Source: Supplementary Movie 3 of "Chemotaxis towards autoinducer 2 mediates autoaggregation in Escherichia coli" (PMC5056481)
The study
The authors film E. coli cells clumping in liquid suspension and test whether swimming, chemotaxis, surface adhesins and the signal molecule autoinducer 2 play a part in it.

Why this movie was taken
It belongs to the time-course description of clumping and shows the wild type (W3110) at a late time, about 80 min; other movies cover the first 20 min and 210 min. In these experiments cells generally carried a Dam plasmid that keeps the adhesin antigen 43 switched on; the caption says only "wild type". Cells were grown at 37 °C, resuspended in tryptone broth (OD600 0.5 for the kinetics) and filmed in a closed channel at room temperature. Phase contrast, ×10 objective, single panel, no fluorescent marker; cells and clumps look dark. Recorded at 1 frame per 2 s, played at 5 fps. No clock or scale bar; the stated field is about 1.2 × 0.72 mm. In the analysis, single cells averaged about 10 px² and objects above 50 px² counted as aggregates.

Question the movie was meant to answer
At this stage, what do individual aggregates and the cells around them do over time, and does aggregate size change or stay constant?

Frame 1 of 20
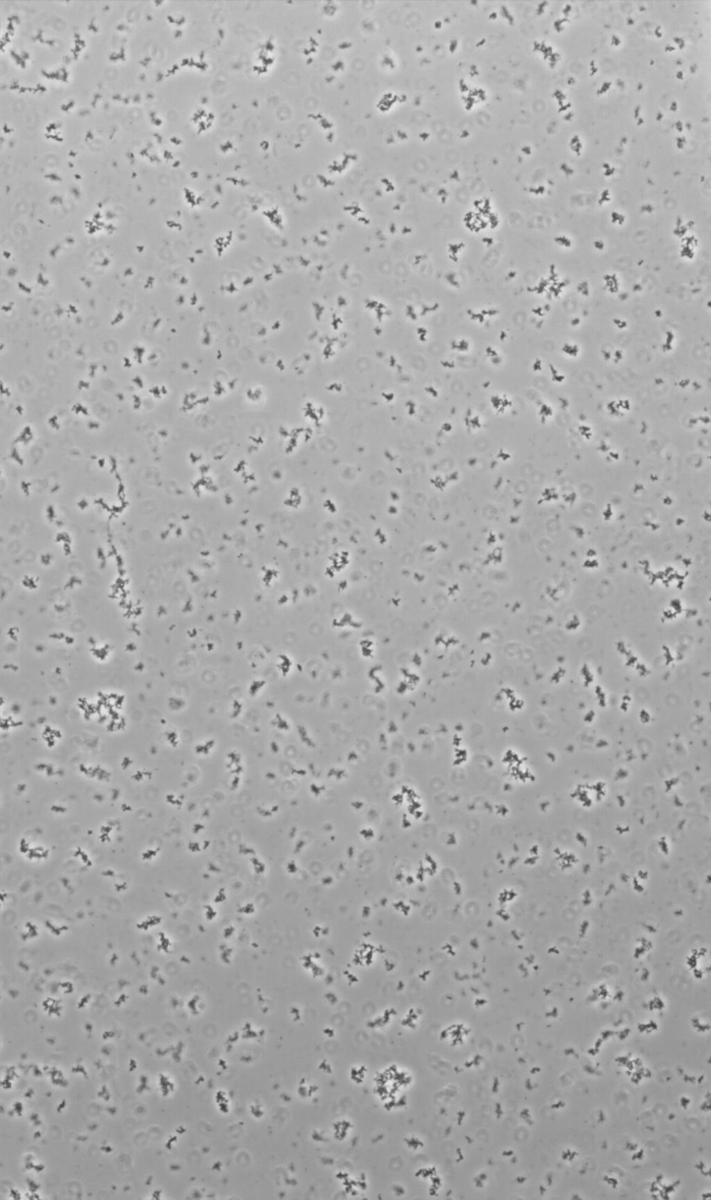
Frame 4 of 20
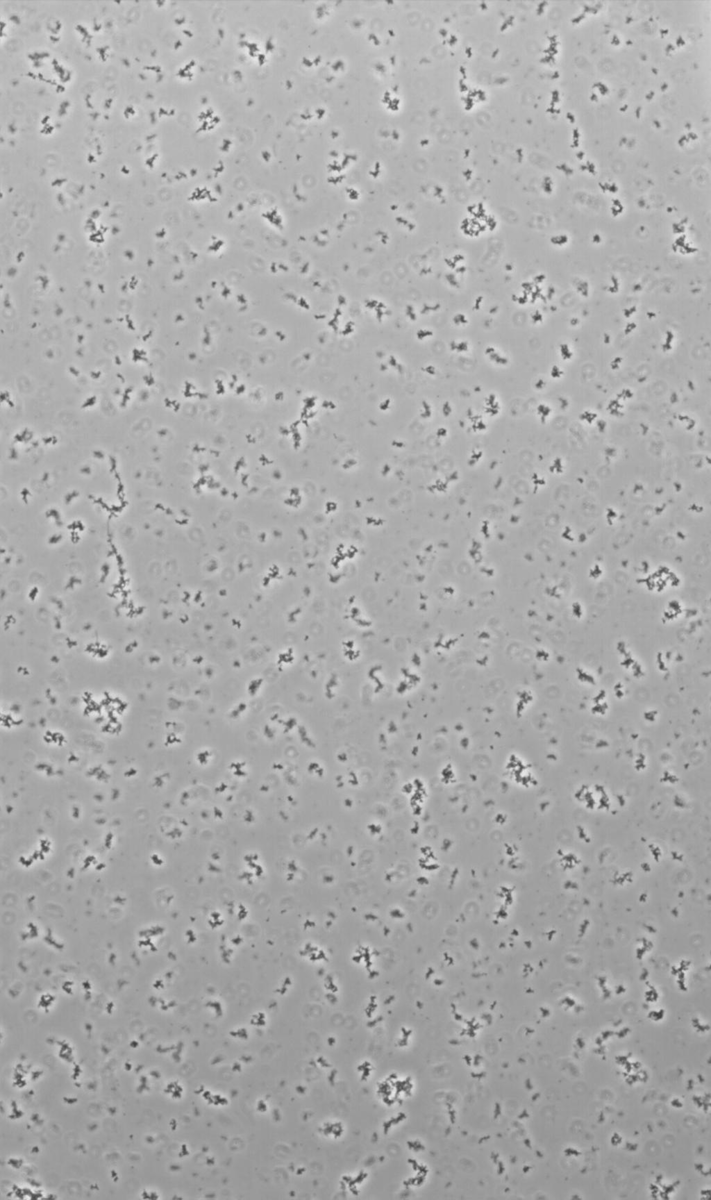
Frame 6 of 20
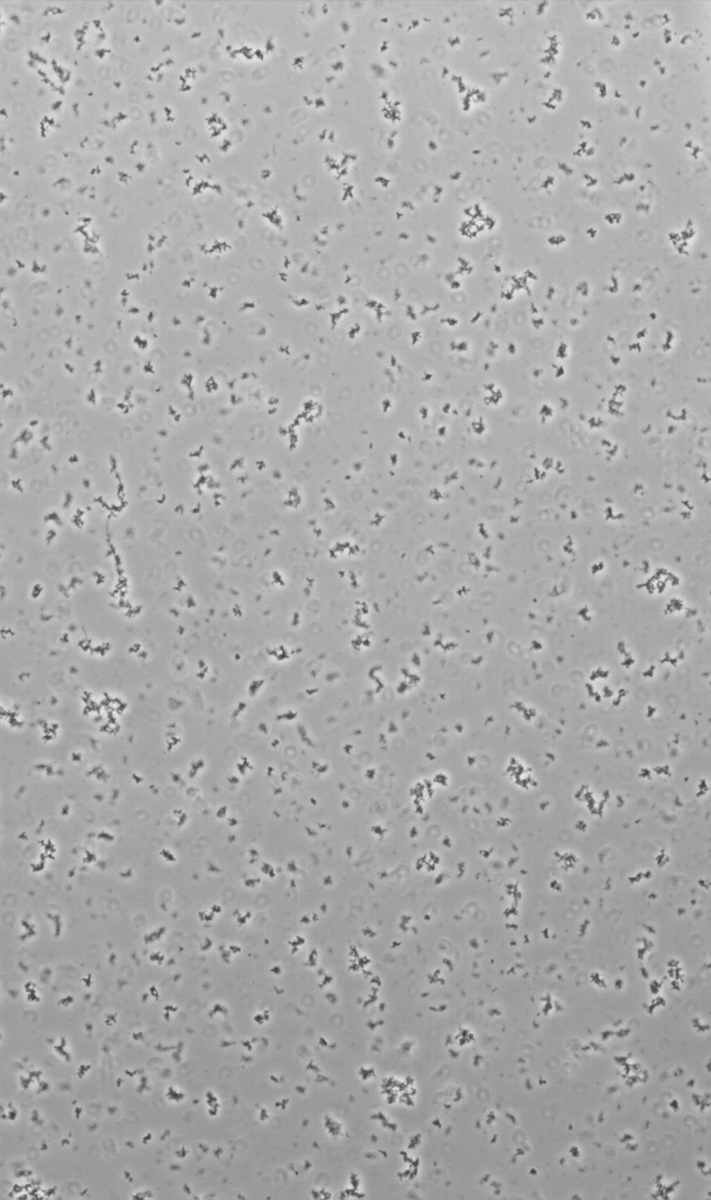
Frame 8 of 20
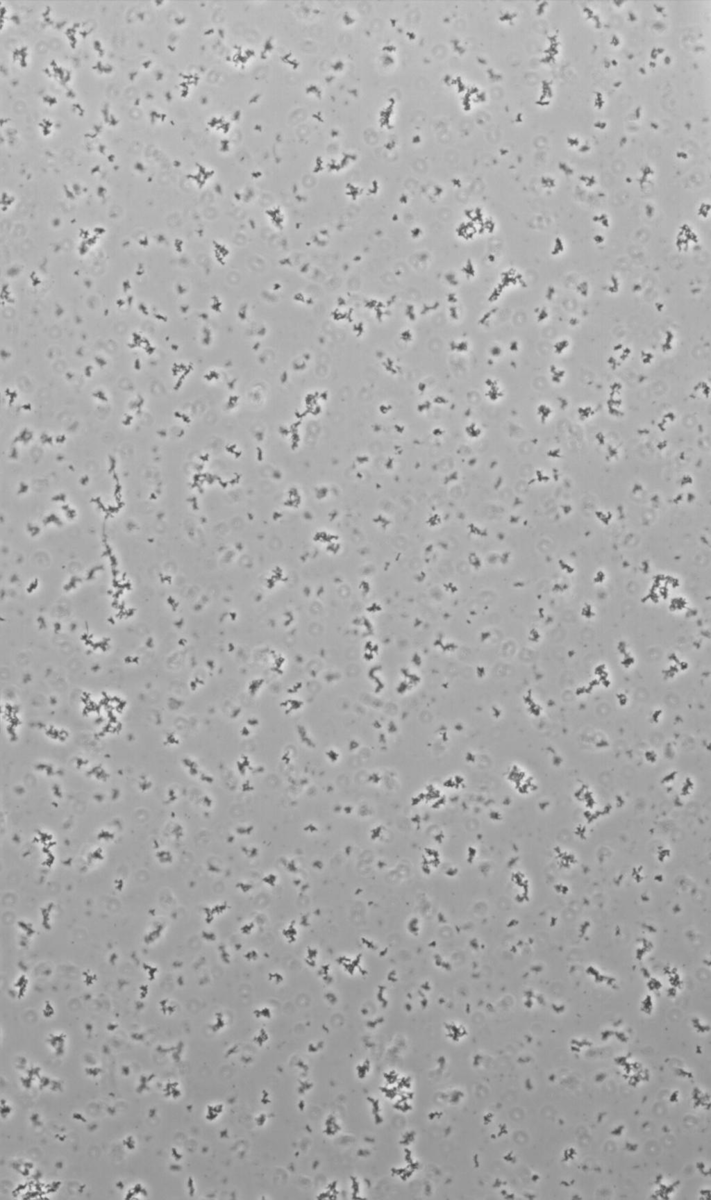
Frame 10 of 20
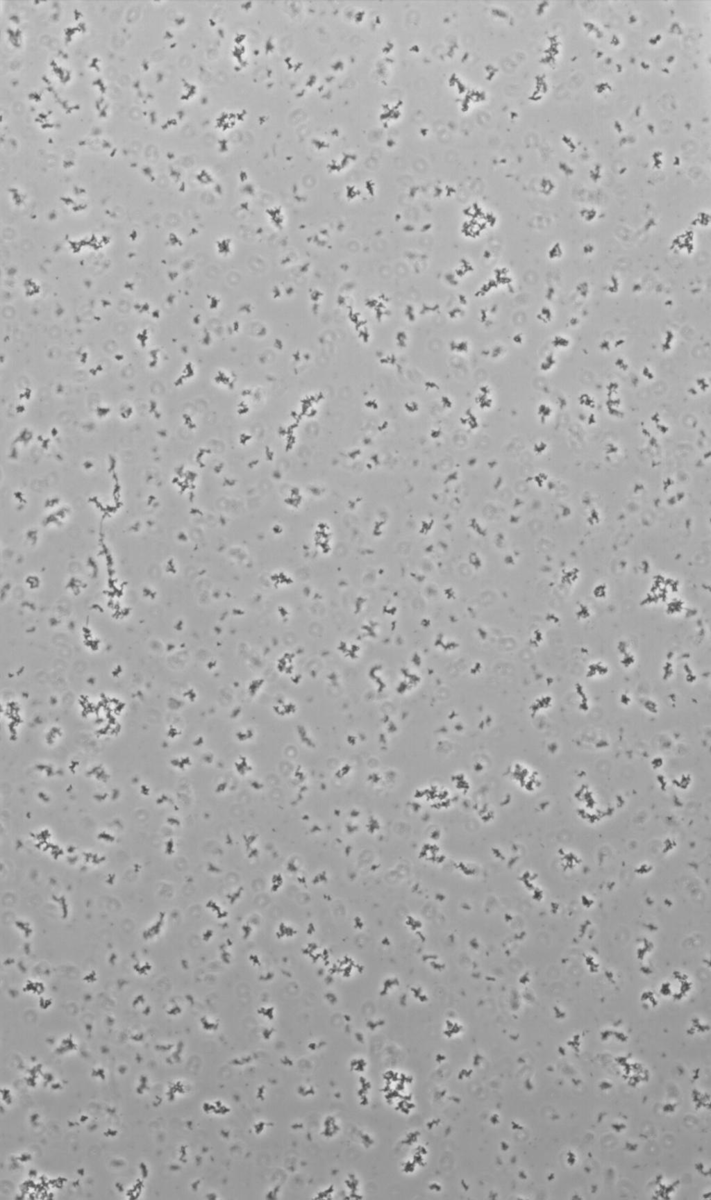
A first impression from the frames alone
Contacts turn over within seconds while aggregate size stays flat. Frames: junctions form, bend and fail within a few 2 s samples (the comb-like assembly by frame 12, apart by 13-14; the V cluster curls near frame 17 and is in separate pieces by 19). Earlier counts in the notes show no trend in aggregate number or area-weighted size over 38 s. Inference: the plateau may be a dynamic steady state in which multicellular pieces, not only single cells, are exchanged. That raises the question of why size takes minutes to build if contacts remodel in seconds; most encounters may be non-productive, with only rare multi-contact joins driving growth. Overlap in depth and rotation can mimic some events.

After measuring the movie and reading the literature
Clumps joining and parting: mostly passing by
In one 38-second movie of clumped E. coli, moving clumps seem to join and part within seconds while overall clump size hardly changes, but clumps that pass without sticking would give about as many such events, and the source paper already describes individual clumps as changing in size.

At about 80 min the field holds many open, branched clumps, some still and some moving. Do they exchange pieces within seconds while overall size stays constant?

First, what is missing. Telling touch from overlap needs 3D imaging, and exchange needs two colours; neither can be had from this single-plane movie. No movie of paralysed or Ag43-minus cells exists. The mechanism is therefore untested.

What is seen is partly as described. Of three named cases, one is sustained: a one-cell-wide waist joins two bodies for about 26 s, then opens. The comb is continuous with a passing clump in one frame. The V was misread: its two clumps are already separate at frames 9-10. Aggregate number changes by +0.6 ± 2.5 % and area-weighted size by +3.9 ± 2.1 % in 38 s. That excludes fast growth in number but is too short to prove a plateau; the paper's Fig. 1f plots one over 40-120 min.

To test overlap I added the movie to shifted or mirrored copies of itself and compared real joins with impossible cross-copy joins under the same crowding. Real against cross joins were 23.2 v 22.9, 65.6 v 72.2, 12.1 v 15.7 and 27.1 v 18.1 at four settings: no excess in three, half as many again in the strictest. Splitting rates were alike (0.067-0.084 v 0.068-0.084 per frame). Contacts made rigid split in only 4 of 114 cases, so lasting bonds would have shown.

Against this reading: without the crowding correction, real joins exceed overlap at three of four settings (31 v 24.5, 89 v 71.2, 37 v 15.0; not 13 v 13.6) and real contacts split less often at all four. Many composite events were ambiguous, and overlap cannot be told from brushing without adhesion. I conclude that most brief events in this movie need no bond formation or failure, at about 65 %.

Balance of joins and splits does not mark a steady state: it also holds at 500-700 s in movie 1 (62 and 62), while aggregates grow.

The source paper, citing this movie, already calls individual aggregates highly dynamic in size. Supplementary Fig. 7 plots several-cell steps in five early aggregates. It gives no contact lifetimes or overlap control. Merging and breaking in a stationary state is known for active colloids.

Verdict: visible, ordinary, and mostly explained by passing clumps; multicellular exchange stays open.

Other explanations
1. Dynamic steady state with exchange of multicellular pieces (first reader). Needs two-colour exchange: not runnable. For: joins and splits balance (89/86), near-flat size, excess joins at 1 of 4 settings, 1 clear waist break, steps of about 50-100 px² in Supplementary Fig. 7. Against: 3 of 4 settings show no excess over overlap; balance also holds (62/62) in movie 1 at 500-700 s while aggregates grow, so it does not mark a plateau. About 20 %.

2. No bonds fail at all: only rotation and overlap. For: the match; in the waist case the upper body stayed in place after the gap, so rotation of two surface-held bodies could mimic it. Against: the in-focus waist, the strict-threshold excess. About 15 %.

3. Segmentation flicker of weak bridges. For: thresholds cut up open aggregates; it may contribute to the strict-threshold excess. Against: a 4 px gap was required; rigid controls split in 4 of 114. Contributor, not counted separately.

4. Drift or focus change: no drift or brightness change.

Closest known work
Nearest: PMC5056481 (source, opened): same movie, said to show aggregates dynamic in size. Left as new: only the overlap test and contact counts, which do not support more than the paper says.
PMC5814572 (opened, passages): active Janus colloid clusters with merging, breaking and exchange in a stationary state; about 90 % single-particle events. Two-dimensional, not bacteria.
PMC8514234 (opened, passages): zebrafish gut bacterial clusters; single-cell fragmentation, break-up into medium pieces called rare.
PMC8632791 (opened, passages): review of chemotaxis-aided autoaggregation; no piece exchange in the passages seen.
Abstract openings only: PMC8759663 (merging macroscopic Enterobacter aggregates), PMC7568532 (Caulobacter rosettes moved by motile members), PMC8132470 and PMC4565587 (Neisseria aggregates).

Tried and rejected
Drift, brightness, repeated frames: not the cause. First segmentation script gave no output, replaced. Merged-area and darkness ratios: do not separate real from virtual. Automatic gaps for named cases: unreliable. Join/split balance as a plateau test: fails in growing wild type. My earlier reading that longer real contacts show an adhesive minority: withdrawn after the crowding-matched comparison. Side observation, not pursued: in the 210 min 'dispersing' movie, objects above 50 px² rise from 22 to 48 in 38 s, cause unknown.

